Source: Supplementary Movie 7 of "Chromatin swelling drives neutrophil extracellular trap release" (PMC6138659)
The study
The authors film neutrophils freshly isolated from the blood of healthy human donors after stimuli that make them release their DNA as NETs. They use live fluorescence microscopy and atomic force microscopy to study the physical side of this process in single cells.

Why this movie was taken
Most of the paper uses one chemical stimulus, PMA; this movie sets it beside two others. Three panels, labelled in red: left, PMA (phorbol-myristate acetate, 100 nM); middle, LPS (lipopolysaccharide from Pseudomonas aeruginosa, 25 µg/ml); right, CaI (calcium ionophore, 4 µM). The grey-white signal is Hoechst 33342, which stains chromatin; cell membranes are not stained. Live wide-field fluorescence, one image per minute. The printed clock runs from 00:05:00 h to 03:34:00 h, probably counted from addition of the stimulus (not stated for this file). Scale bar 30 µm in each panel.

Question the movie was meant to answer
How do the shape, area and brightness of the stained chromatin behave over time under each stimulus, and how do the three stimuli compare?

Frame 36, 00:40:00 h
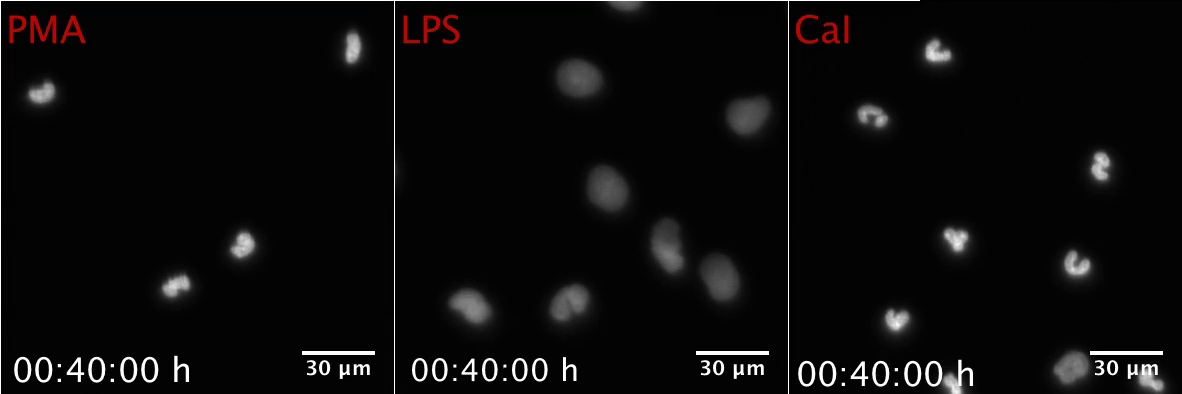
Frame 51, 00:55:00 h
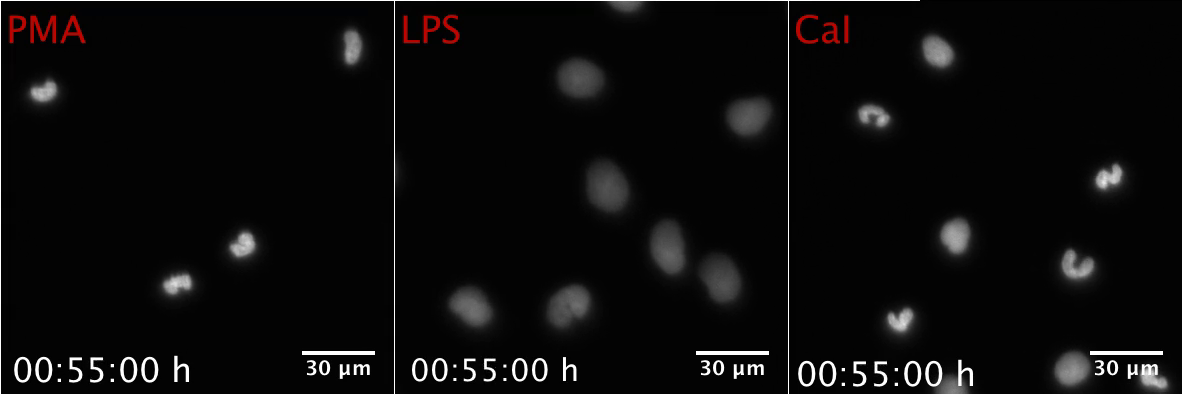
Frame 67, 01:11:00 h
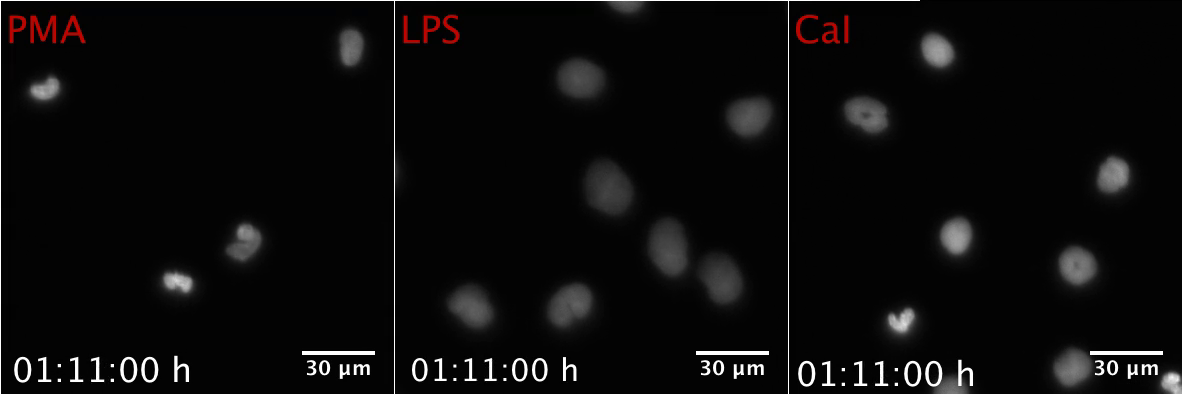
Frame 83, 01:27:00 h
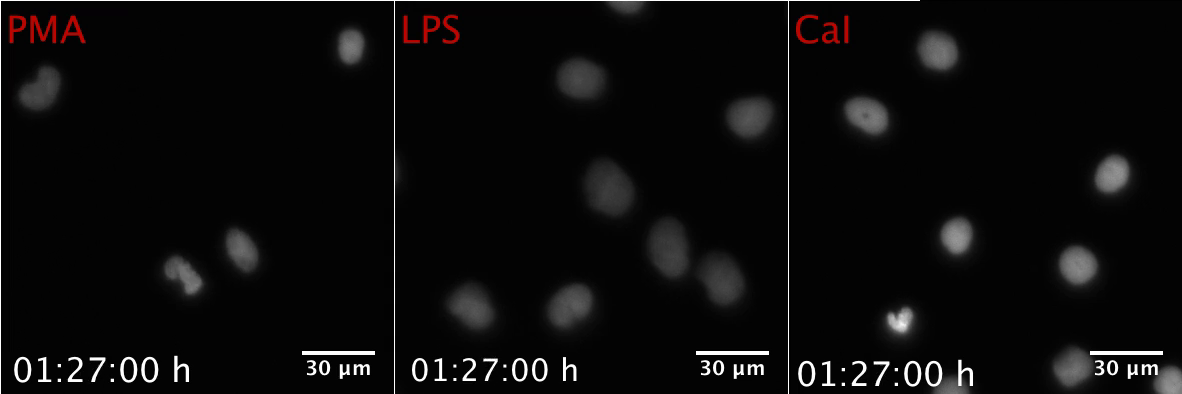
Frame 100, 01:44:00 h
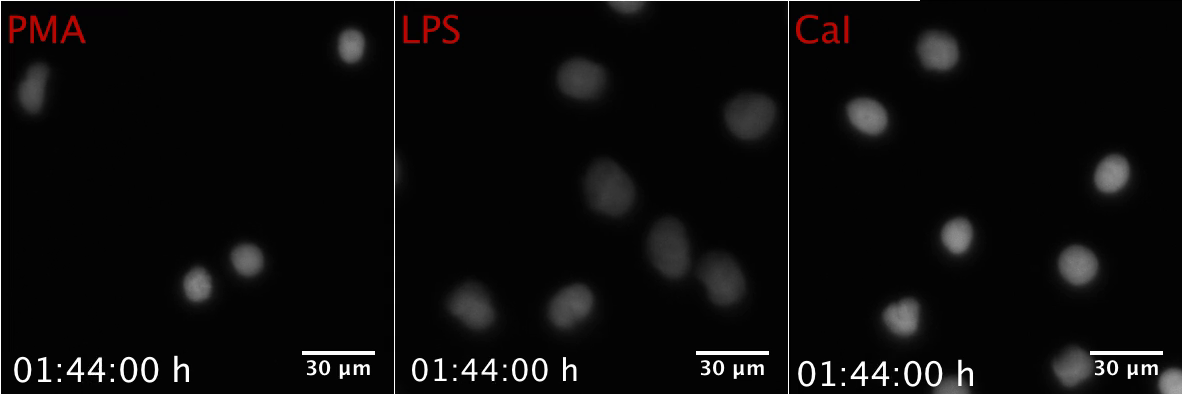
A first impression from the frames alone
Chromatin bulges from one side after an abrupt step and later shows a faint, diffuse fringe toward its neighbour. Seen: at 00:34 this chromatin is a smooth oval. By 00:40, after the one-minute step at 00:37, it has a shoulder on the side facing the narrow nucleus. The shoulder persists, with a concavity below it, and from about 01:22 to the end its edge is faint and diffuse, reaching almost to the neighbour. The notes call LPS outlines smooth and rounded with no DNA leaving. Inference: an enclosing layer may have opened locally, so chromatin herniated on one side and a thin part spread outward. This would be the best candidate in the LPS panel for directional escape. The late bridge could be only summed out-of-focus glow from two close bodies, but the early shoulder appears while the gap is wider.

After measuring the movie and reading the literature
Chromatin jump fits cell rupture; bridge unproven
The sudden one-minute widening of this LPS-treated cell's DNA is real and looks like the rupture step the paper already plots, its shoulder flanks a notch the nucleus had all along, and the late faint bridge to the neighbour needs no escaping DNA to explain it, although a very dim plume cannot be ruled out.

The finding concerns one LPS-treated neutrophil said to bulge from one side at 00:37 and later to send a faint fringe toward a neighbour. No membrane, lamin or impermeant DNA dye is present, so which layer opened cannot be tested here.

The step is real. Chromatin area rises 18% in one minute with total fluorescence unchanged, while 5 of the 6 other LPS cells change by 2% or less; background and edge sharpness are steady. The two lobes decondense unevenly at 00:19-00:24, the outline stalls, shrinks slightly and rounds, then springs outward. The paper plots this pattern as t3, membrane rupture, including for LPS. A later jump occurs in 4 of 7 LPS cells here and in 35 of 63 cells of PMA Movie 3. Against this reading, three LPS cells, the neighbour among them, show none, and this jump is smaller than the typical PMA one.

The shoulder is not simply a one-sided hernia. All directions expand, and the two largest moves flank a waist that keeps the same bearing in 45 of 45 measured frames. It is the notch of the old two-lobed nucleus, softened during confinement. The neighbour's side is dimmer and softer, but that soft sector also covers other directions, and cells C, E and F have one too. The step's displacement pattern matches the earlier shape only weakly.

The fringe gives no good evidence of escape. After the step this cell's edge advances about 0.7 um, the neighbour's about 6 um. From 02:38, gap light is no more than the sum of two halos in both masks used. Before that the test is mask-dependent: excess up to 36% at 01:04 with one mask, 1.11-1.19 at 01:44-02:11, against 0.73-0.90 with another. The halo model also over-predicts narrow gaps, so a plume of about 10% of the cell's brightness could hide, and the PMA control pair never comes as close. Blur is the better account, not a proven one.

So the first reader saw a genuine event and gave it too local a meaning. Opening of an enclosing layer is plausible and already the paper's account; one-sided escape is not shown.

A by-product, for PMA only: in Movie 3, outlines become more irregular at the jump in 31 of 33 cells and resemble the earlier swollen shape more than chance. The main movie does not repeat it (3 of 8), a first measure missed it, and flattening of a tall cell could produce it. Confocal stacks across rupture with a membrane dye would decide.

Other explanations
1) Local herniation through one hole (first reader). For: the neighbour's side is one of the two largest movers and is dimmer and softer. Against: all directions expand, the other flank of the waist moves as far, the waist stays. About 12% as the main event; a local opening within a general release is not excluded.
2) Thin DNA plume toward the neighbour. For: gap ratios 1.12-1.36 at frames 33-78 with the 65% mask, 1.16-1.31 with the third mask, still 1.11-1.19 at frames 100-127 with the 65% mask. Against: 0.7 um edge advance, ratio at or below 1 from frame 154 in both masks. The 65% mask leaves this cell's soft edge inside the gap, and the neighbour's brighter end faced the gap early, so its free-side halo may be too low (inference). About 20%.
3) Rotation or refocus of the cell. Against: waist bearing fixed, edge sharpness and other cells unchanged. Under 5% for rotation. Flattening of a tall rounded cell at rupture may contribute (about 30%); untested in 2D.
4) Late envelope opening around remaining compact chromatin, not plasma-membrane rupture. For: first expansion went lobe by lobe; jump is small. Against: outline already swollen and rounded. About 15%.

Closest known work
PMC6138659 (opened; source, nearest): same swelling, confinement and sudden t3 jump, including an LPS curve; lobed shape kept in P2. Left over: reappearance of lobes after t3, and outline behaviour of single LPS cells.
PMC10418979 (opened by passages): A23187 and PMA; lobes fuse, chromatin fills the cell, then is ejected, including 'shoots' through a local membrane pore. Same kind as the first reader's directional escape; differs in stimulus, fixed cells, and clear ejection tracks, which this cell lacks.
PMC5423591 (opened by passages): live comparison of inducers including LPS; nothing on shoulder or bridge in the passages read.
PMC8933507 (abstract opening only): isolated nuclei elastic under swelling; related to shape recovery, different system.

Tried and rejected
Halo line profile gave mean excess +0.9, +3.2, -1.5 grey levels at frames 42, 78, 127 and failed at frame 200 once the bodies met. Subtracting the point-reflected neighbour was contaminated by cell C on the lower side and not used for numbers. The PMA pair control failed in checks and worked in a check (0.91-1.04), but its gaps are 12-28 px, so it does not validate narrower gaps. Corr of step displacement with earlier shape, 0.42, is not distinctive; with another window -0.02. Solidity showed no consistent fall, so outline harmonics were used afterwards, a post hoc choice. The automatic finder put this cell's jump at frame 31, two early. CaI cell 6 was mis-tracked in a check and ignored.

